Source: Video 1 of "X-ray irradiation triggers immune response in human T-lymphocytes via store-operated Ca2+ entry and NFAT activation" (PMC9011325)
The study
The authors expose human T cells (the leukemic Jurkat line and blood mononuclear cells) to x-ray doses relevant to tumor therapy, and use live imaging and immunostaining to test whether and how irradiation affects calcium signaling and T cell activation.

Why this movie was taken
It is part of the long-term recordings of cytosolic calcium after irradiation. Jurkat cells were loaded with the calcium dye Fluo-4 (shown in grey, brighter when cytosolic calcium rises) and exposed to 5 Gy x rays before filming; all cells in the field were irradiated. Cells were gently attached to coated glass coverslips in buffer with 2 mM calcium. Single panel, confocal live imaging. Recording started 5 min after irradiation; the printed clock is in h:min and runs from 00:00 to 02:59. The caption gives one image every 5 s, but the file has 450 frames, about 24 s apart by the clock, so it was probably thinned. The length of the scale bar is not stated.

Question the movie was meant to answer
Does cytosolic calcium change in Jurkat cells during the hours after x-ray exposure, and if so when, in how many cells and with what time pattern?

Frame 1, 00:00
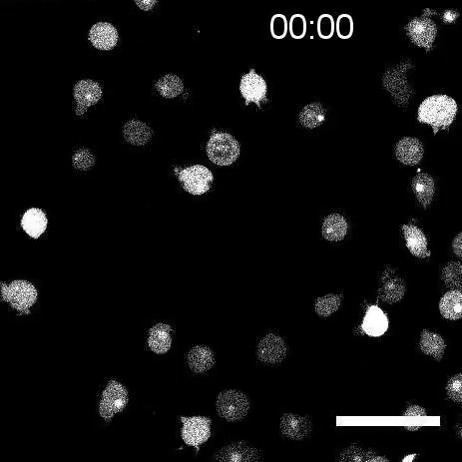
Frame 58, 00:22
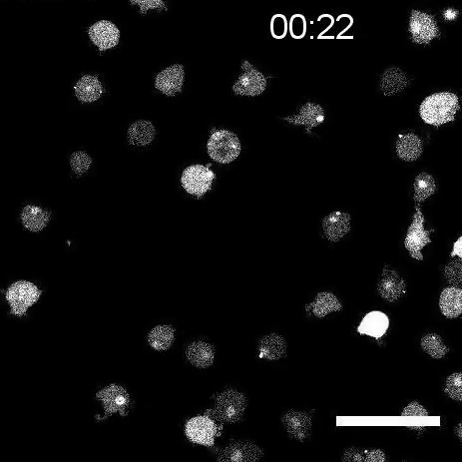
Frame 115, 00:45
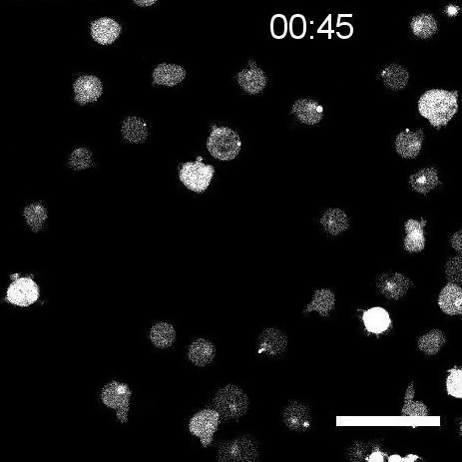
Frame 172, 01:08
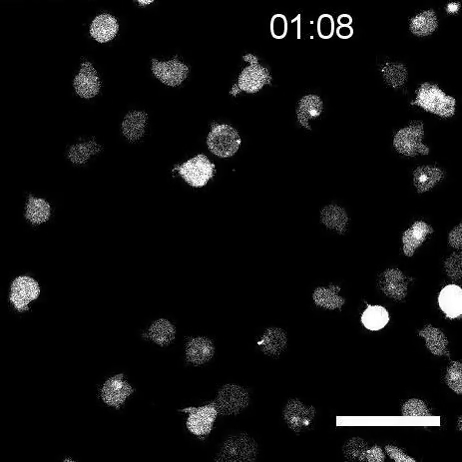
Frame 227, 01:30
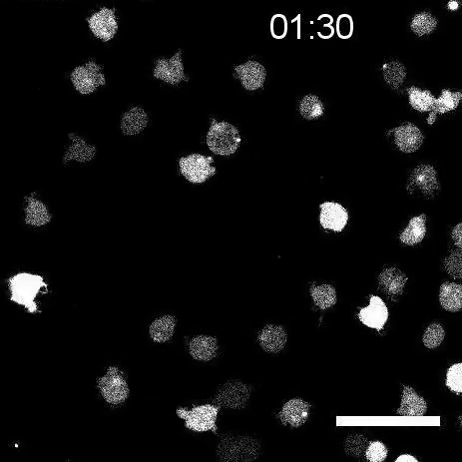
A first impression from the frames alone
Calcium spiking keeps building for three hours, by recruitment of silent cells and by rising spike counts, with no decline by the end. Frames and the notes' traces: of 29 traceable cells, 13 had spiked by 00:30 and all 29 by 02:30. Rises per half hour went from about 27 to about 108. A direct radical burst or acute membrane damage would be expected to peak early and fade, so a ramp suggests a slowly accumulating cause, such as a DNA-damage or oxidative feed-forward loop, or IP3 receptor/Orai1 sensitization (inference). Without sham cells, the same ramp could come from cumulative laser exposure, settling on the coating or dye toxicity.

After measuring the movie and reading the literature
Calcium flashes keep building after x-rays
In one field of irradiated T cells filmed for three hours, calcium flashes became about five to eleven times more frequent depending on the threshold, because silent cells joined in and active cells flashed more often; the source paper already plots this build-up, and the movie has no unirradiated cells, so it cannot show that x-rays are the cause.

The test that matters most cannot be run: no unirradiated or light-dose movie was supplied, so this movie can show that calcium activity builds, not why.

Jurkat T cells given 5 Gy of x-rays fire brief calcium pulses, and the question is whether firing keeps increasing for three hours. In this one field it does. In 25 cells that could be followed, pulses per half hour rose from 14 to 95; 22 of the 25 fired more in the last hour than the first. Both parts of the claim hold: 2.3 times more cells active and 2.95 times more pulses per active cell. After its first pulse a cell usually speeds up (17 of 21 eligible cells, 3 slowed, p=0.0026), and removing the five brightest cells strengthens this. Every threshold gives the ramp. There is no decline at the end, but the 16 cells that started early level off about 80 minutes after onset, so growth late in the movie owes much to newcomers.

Imaging artefacts do not explain it: drift was tracked and no frames repeat, and non-spiking cells do not brighten together. Pulse heights are clipped by the display. "All 29 cells" is wrong: two show no clear spikes, one is saturated and one could not be followed.

A slowly accumulating cause is only partly supported. The paper's own controls, filmed for three hours, oscillate with probability about 0.1 against 0.56, and blocking calcium entry reduces the response, so light, settling or dye are unlikely as sole cause. Evidence on the other side: five cells fired within five minutes, about the spontaneous fraction, and four of them also became busier; 19-22 of 25 cells meet the paper's five-pulse rule, more than it reports; blue light alone raises calcium in these cells, and they oscillate when settling on glass. Gradual recruitment also follows from a constant stimulus and differing thresholds.

The finding is already in the paper. Fig. 1C overlays 15 irradiated cells with pulses growing denser and taller for about three hours, and the text gives the delays and argues against a direct radical effect. Only the counts and their split are left as new.

One mismatch deserves a check. STIM1/Orai1 clusters, the proposed trigger, peak at 15 minutes and fall by one hour, while firing rises to three. A slower second step may be involved, or few residual clusters may suffice. Sham and irradiated cells side by side, with varied light dose and clusters followed to three hours, would decide. Real, but ordinary for this paper.

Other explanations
1. Blue-light stimulation by imaging, main cause or contributor: about 20%. For: 488 nm light raises Fluo-4 calcium in Jurkat cells through H2O2, Lck and PLC-gamma1; spontaneous cells also ramp. Against: half-time there is 38 s at 17 mW/cm2, and most of the paper's unirradiated 3 h recordings stay flat. X-ray and light synergy is not excluded; I found no light-dose control.
2. Settling on glass, or dye toxicity: about 12%. For: the group writes that Jurkat cells oscillate when settling on glass and that the coating was essential to prevent it; control trace Fig. 1Bii has a rising baseline. Against: the low control rate under the same coating.
3. Field selection or spontaneously active cells: about 5%. For: five early cells, high responder fraction. Against: the other 20 rise from 7 to 71 per half hour.
4. Gain, focus, drift, saturation or detection: under 3%. Against: smooth drift of about 16 px was tracked, no repeated frames; a dim edge cell falls 60 to 28; pulses are discrete and hold at every threshold. For: edge sharpness rises 28 to 39 and thresholded cell area 0.140 to 0.156, as brightening itself would give; cell 9 falls 107 to 82 and returns to 101. Thinning to 24 s may miss short spikes, equally early and late. Saturation makes counts in bright cells unreliable; without them the ramp is stronger.

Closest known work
Nearest: PMC9011325 (source, opened), the same ramp in Fig. 1C; left as new only the counts over time and their split into recruitment and rate.
PMC5936756 (Voos 2018, opened at passages): same cell line, dye and coating; 1.25 Gy, oscillations after about 30 min, 67% vs 7% of controls at 1 h; no 3 h build-up in the passages read; names settling-induced oscillations.
PMC5171715 (opened at passages): blue light raises calcium in Jurkat cells through H2O2 and PLC-gamma1; no x-rays, seconds to minutes.
PMC10641176 (abstract, and a word search without matches): antigen-induced oscillations in Jurkat cells; no radiation.
PMC9126623 (commentary on the source): not available.

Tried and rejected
Gain, focus or drift as the source: not supported. Threshold dependence (seven criteria): ramp holds at all. Saturated bright cells driving it: rejected, stronger without them. Synchronous waves (circular-shift test): p=0.23, none detected. Longer spikes: none. Early brightness predicting onset: rho -0.32, p=0.12. Spontaneous cells alone: rejected, the other 20 rise tenfold. Rate rising without limit in each cell: not supported, 16 early starters level after about 80 min. Video 2 as a control: unusable.

